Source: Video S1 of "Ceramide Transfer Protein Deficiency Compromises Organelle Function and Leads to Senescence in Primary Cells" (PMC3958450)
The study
CERT carries the lipid ceramide from the endoplasmic reticulum (ER) to the Golgi complex. The authors derive primary mouse embryonic fibroblasts (MEFs) from CERT-deficient embryos (Cert gt/gt) and from wild-type siblings (Cert +/+), culture them in 3% oxygen, and compare lipids and organelles.

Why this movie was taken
It is the wild-type control of a pair; the companion movie shows Cert gt/gt cells. Late-passage (P5) Cert +/+ MEFs were stained with ER-Tracker green, a live-cell dye, so green marks the ER. Single panel, 10 frames of 235 by 226 pixels, covering about 5 min in total; the exact frame interval, the scale and the imaging plane are not given, and no clock or scale bar is printed in the frames. The genotype comes from the caption and file order, as the frames carry no label.

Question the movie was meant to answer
What does the ER network look like in living control MEFs, and how, if at all, does its arrangement change over a few minutes, for comparison with CERT-deficient cells?

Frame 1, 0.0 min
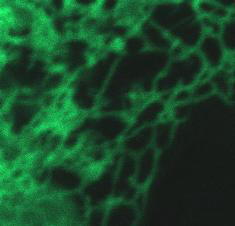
The ER of this control fibroblast forms a dense central mass that opens into a network of fine tubules toward the cell edge. ER-Tracker fills the interior almost continuously, consistent with sheets or tightly packed tubules that this resolution cannot separate. Toward the periphery, single tubules meet mostly at three-way junctions and enclose polygons of unlabelled cytosol, where other organelles may lie. The outermost tubules run roughly along the margin; the empty area beyond is either outside the cell or thin lamella without ER. A dim, smooth region at the inner edge is probably the nucleus, with out-of-focus ER above or below it.

In other cells, reticulon-family proteins curve the tubules, atlastins fuse them into junctions, and microtubule motors or growing microtubule tips pull out new ones, so the network remodels within seconds to minutes while staying connected. The ER also makes ceramide, which CERT delivers to the Golgi for sphingomyelin synthesis. With CERT present, ceramide should not build up in ER membranes, so this cell gives the baseline for judging the mutant.

At the start, the network looks continuous and well spread, without obvious widespread fragmentation or swelling. One frame cannot show whether the tubules are moving; the next few minutes test that.

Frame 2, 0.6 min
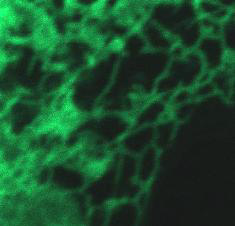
Within about half a minute, the ER adjusts individual tubules while keeping its overall layout. The peripheral polygons and most of their three-way junctions persist, and the bordering tubules still follow the cell margin, so the framework is stable on this timescale. Even the thin tubule that crosses a large outer polygon is still faintly resolved, so no clear loss of a link is seen at the edge. Further in, fine strands have become clearer across a gap in the dense ER. The long tubule spanning the central gap stays connected but bends from nearly straight to gently bowed, as a flexible membrane tube would if its anchors or tension shifted.

The bend fits a tubule sliding or relaxing, probably along microtubules, but the frames do not show the intermediate steps. The fine strands could have moved into focus, so I would not call them new tubules or fusions yet. The wild-type network is therefore mobile locally, without visible widespread fragmentation.

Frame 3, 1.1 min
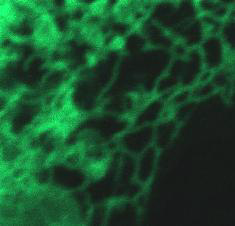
The inner ER rearranges over this half minute while the outer network mostly holds its shape. In the gap within the dense ER, the fine strand that ran nearly straight across is now a short, curved strand near the gap's upper end, and the lower part of the gap has cleared. The tubule may have detached or retracted and relaxed into a bend, but it could also have slid sideways or tipped out of focus. The thicker ER bordering this gap changes outline too, so membrane is probably shifting between neighbouring sheets or tubule clusters, perhaps pulled by motors or displaced by organelles in the unlabelled cytosol.

Toward the cell edge, most polygons and junctions persist, and the long tubule across the central gap keeps its bow. That bend has therefore lasted at least one interval and was not a momentary flicker. The control ER still shows no obvious fragmentation.

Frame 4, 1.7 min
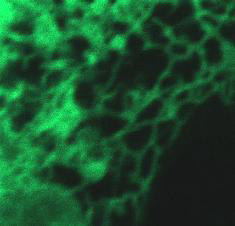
The control ER keeps remodelling locally, and the changes now reach the outer network. In the inner gap, the short curved strand has almost disappeared, which fits continued retraction, though it may have left the focal plane. The ER beside this gap has gathered from a diagonal band into a compact patch, while a neighbouring ER-free space has become rounder and better defined, perhaps because an unlabelled organelle occupies it.

The long tubule across the central gap has dimmed along most of its length, to a little over half its earlier contrast, while a short branch near its lower end is clearer. Thinning, sideways sliding or a focus change could all explain this. Focus deserves weight, because the presumed nucleus is also gaining a clearer outline around a dimmer interior. Nearer the edge, one small polygon has widened and a strand dividing its neighbour has faded, as expected if junctions slide or tubules merge, but no intermediate steps are visible. Most polygons along the margin persist, so the network stays largely connected while its individual links change.

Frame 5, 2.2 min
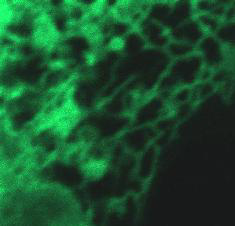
The ER now appears to send a tubule into the large central gap. The short branch noted near the gap's lower end has become a longer, straight strand that seems to end freely in ER-free cytosol. In other cells, motors or growing microtubule tips pull out straight tubules like this, and atlastin can fuse the tip to a neighbour. Extension is therefore the likeliest reading, though an existing tubule could have straightened or tilted into focus. No contact with the far side is visible, so I would not call it a new junction.

Along the cell edge, the bordering tubule has straightened and an outer polygon has narrowed, with strands now crossing it, probably as junctions slid or the edge drew in slightly. The presumed nucleus also has a clearer rim, consistent with the nuclear envelope, itself part of the ER; a small focus shift may contribute. The dense inner patches largely persist, so the thin tubules change most.

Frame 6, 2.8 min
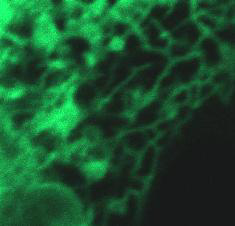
The ER tubule in the central gap keeps advancing, which strengthens the extension reading. It is about 40% longer than at 2.2 min, still rooted at the same end, and its outer part now bends toward the tubule bordering the far side. A sloping tubule could also be revealed bit by bit as the focal plane climbs, but its base would then be expected to dim, and the base stays bright. Extension is therefore favoured, not proven. In other cultured cells, motor-driven sliding along existing microtubules is the main way tubules extend, with pulling by growing tips a small fraction (PMC7090928), so a motor is the likelier puller; the bend may mean a curved track or a switch of tracks. The tip still fades out short of the far tubule, so no fusion is visible. The older long tubule beside it is fainter still, so it may be retracting or leaving focus.

The presumed nucleus now has a sharp, thin rim around a dimmer interior, which supports the nuclear envelope reading. This continues a steady trend, as expected if the optical section is moving toward the middle of the nucleus, or the nucleus through it. Dense inner patches and most outer polygons persist, with only small adjustments in the ER-free spaces between them.

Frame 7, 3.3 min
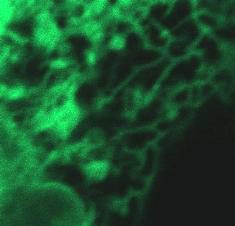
The ER tubule crossing the central gap now appears to reach the network on the far side. Its outer end, which faded out short of the bordering tubule at 2.8 min, now runs into it near an existing junction, while its base stays put. This is the geometry expected when an extending tubule forms a three-way junction. In other cells, atlastin on the two membranes tethers and fuses such contacts. Here fusion is probable but unproven, because a tethered or overlapping tip would look the same at this resolution.

As this link appears, others around the gap fade. The older long tubule is now barely resolved, and the tubule that closed the gap's lower side has lost about half of its early contrast, so the new strand does not yet enclose a clean polygon. Retraction is possible, but the nuclear rim is still sharpening as the nuclear interior dims, which points to a moving focal plane. Nearer the cell edge, a strand that subdivided an outer polygon has faded, leaving a wider opening, while the narrow polygon beside it has tightened. Junction sliding, tubule loss or the same focus change could explain this. The dense inner patches change outline only modestly, so the overall framework holds.

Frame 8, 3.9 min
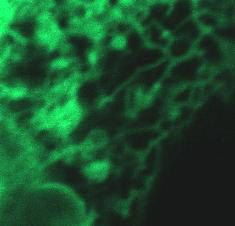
The ER tubule that reached across the central gap keeps its link to the far network, so the contact has outlasted at least one interval. The strand still runs continuously from its original bright base to the junction, now with a gentler bend. A lasting bridge makes stable tethering or fusion likelier than a brief brush past, though overlap cannot be excluded.

The neighbouring tubule that descends from the same junction region has thinned along its middle stretch, leaving a brighter knob below; membrane may be drawing back, or that stretch may have tilted out of focus. Near the margin, several strands around the narrow polygons are also fainter, and the ER beside the nucleus is losing its fine mesh while the nuclear rim brightens, so a focus change is the simpler explanation there.

In the dense ER, the thin strand bordering the inner gap has faded into its surroundings. A rounded loop between the nucleus and the margin is clearer and lies farther toward the cell edge than at 2.8 min, perhaps ER curving around an unlabelled organelle that is being moved. The large patches and nuclear rim persist, with only slight shifts.

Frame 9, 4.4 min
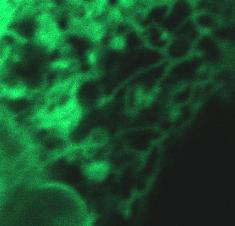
The ER bridge across the central gap survives another interval and still meets the far junction, so that contact is now more likely a stable tether or fused junction. It has changed from a slightly kinked strand into a smooth bow, as a flexible membrane tube might if an intermediate attachment let go. Its near end is less clear. The bridge starts from a bright knob, but only a weak signal now links that knob to the dense ER beside it, as the tubules that met there have dimmed. Free ends are thought to be unstable (PMC5021524), so a link above or below the focal plane is more likely than a true break.

The neighbouring tubule is thinner still in its lower half and its knob has dimmed, so the fading continues through retraction or defocus. The strands along the margin have not recovered. The nuclear interior darkens a little more and the ER beside the nucleus stays smooth, so gradual focal drift probably accounts for much of this.

In the dense ER, two small dim openings persist within the large patch with unchanged contrast. They could be gaps between packed tubules, holes in a sheet, or small unlabelled organelles. The loop is a clear ring, which still fits ER wrapping an organelle. The control ER's overall framework holds.

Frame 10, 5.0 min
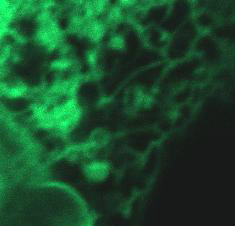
The ER ends the movie with its new bridge across the central gap still joined to the far network and still smoothly bowed. That persistence favours a stable tether or fused junction there, although fusion itself was never resolved. At the near end, the bridge starts from a bright knob whose link to the dense ER is now barely above the surrounding haze, so its attachment there is inferred. The neighbouring tubule has dimmed again in its lower half while its upper part holds, continuing a steady decline since 3.3 min. Retraction would look like this, but so would a tubule sloping out of focus.

Toward the cell edge, the strand separating two polygons has faded and they now read as one larger opening, as expected if a tubule retracts or slides into a neighbour. The ring between the nucleus and the margin persists, with a brighter interior, and a strand from it toward the marginal network is slightly clearer. It has travelled toward the edge since 2.2 min with its form largely kept, which fits ER around a moving organelle, though the organelle is unlabelled.

The dense patch keeps its main opening, so that is unlikely to be noise. Over five minutes, this control ER exchanged individual links while its dense regions and overall framework persisted. The nuclear interior is now much darker and its rim brighter than at the start, so part of the apparent remodelling is probably a change of optical section.

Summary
The ER of this control fibroblast is a connected membrane system: dense patches and the nuclear envelope lie inward, and fine tubules joined mostly at three-way junctions spread toward the cell edge. In other cells, motors and growing microtubules pull tubules out and atlastins fuse them, so links turn over while continuity is kept. At 0.0 min the network was well spread. By 0.6 min a long tubule across the central gap had bowed while most outer polygons held. From 1.7 min that tubule dimmed and a branch near its base appeared, lengthened through 2.2 and 2.8 min, and by 3.3 min seemed to meet the far network. The far contact persisted to 5.0 min, while the bridge's near end lost most of its visible link to the dense ER and the older tubule was lost from view. Throughout, the nuclear interior darkened, and its rim later sharpened; ER beside the nucleus lost its mesh, and marginal tubules dimmed, especially from 2.8 min. A steadily changing optical section explains these together, so late losses at the edge need not be real retractions.

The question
Partly answered. The frames up to 1.1 min show the control ER best: dense, sheet-like or tightly packed membrane grading into a polygonal tubular network. Its arrangement changes locally within minutes, yet neighbouring frames stay very alike. The strongest evidence for remodelling is the tubule that extends by 2.8 min and stays joined at its far end from 3.3 to 5.0 min. Overall polarity persists, without obvious widespread fragmentation. In the companion mutant movie, local patterns matched the next frame much less well (typical correlation 0.4 to 0.8, against 0.93 to 0.96 here, after allowing for shifts), in line with its caption of greater variation. But each movie shows part of one cell, the mutant field holds mostly open network with no nucleus, and frame intervals are not given, so this pair alone cannot establish a CERT effect.

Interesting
1. The ER may exchange one link for another: a bridge forms as the older tubule from nearly the same base disappears. New growth plus retraction, or different heights in a moving focal plane, could both contribute. The bridge's bright base favours real growth; the loss of the old tubule and of the one closing the gap's lower side is less certain. Faster z-stacks with labelled microtubules, plus photobleaching across the bridge, would test this.

2. A dense ER patch between the nucleus and the margin brightens and enlarges until 2.2 min, then stays smooth and rounded. It could be stacked sheets, a whorl, early swelling from dye or light stress, or a thick region entering focus. Electron microscopy of the same cell, a genetically encoded ER marker and lower light doses would separate these.

3. A ring of ER moves toward the cell edge from 2.2 to 5.0 min while largely keeping its form. It may wrap a moving organelle; co-labelling mitochondria, endosomes and lipid droplets would identify it.

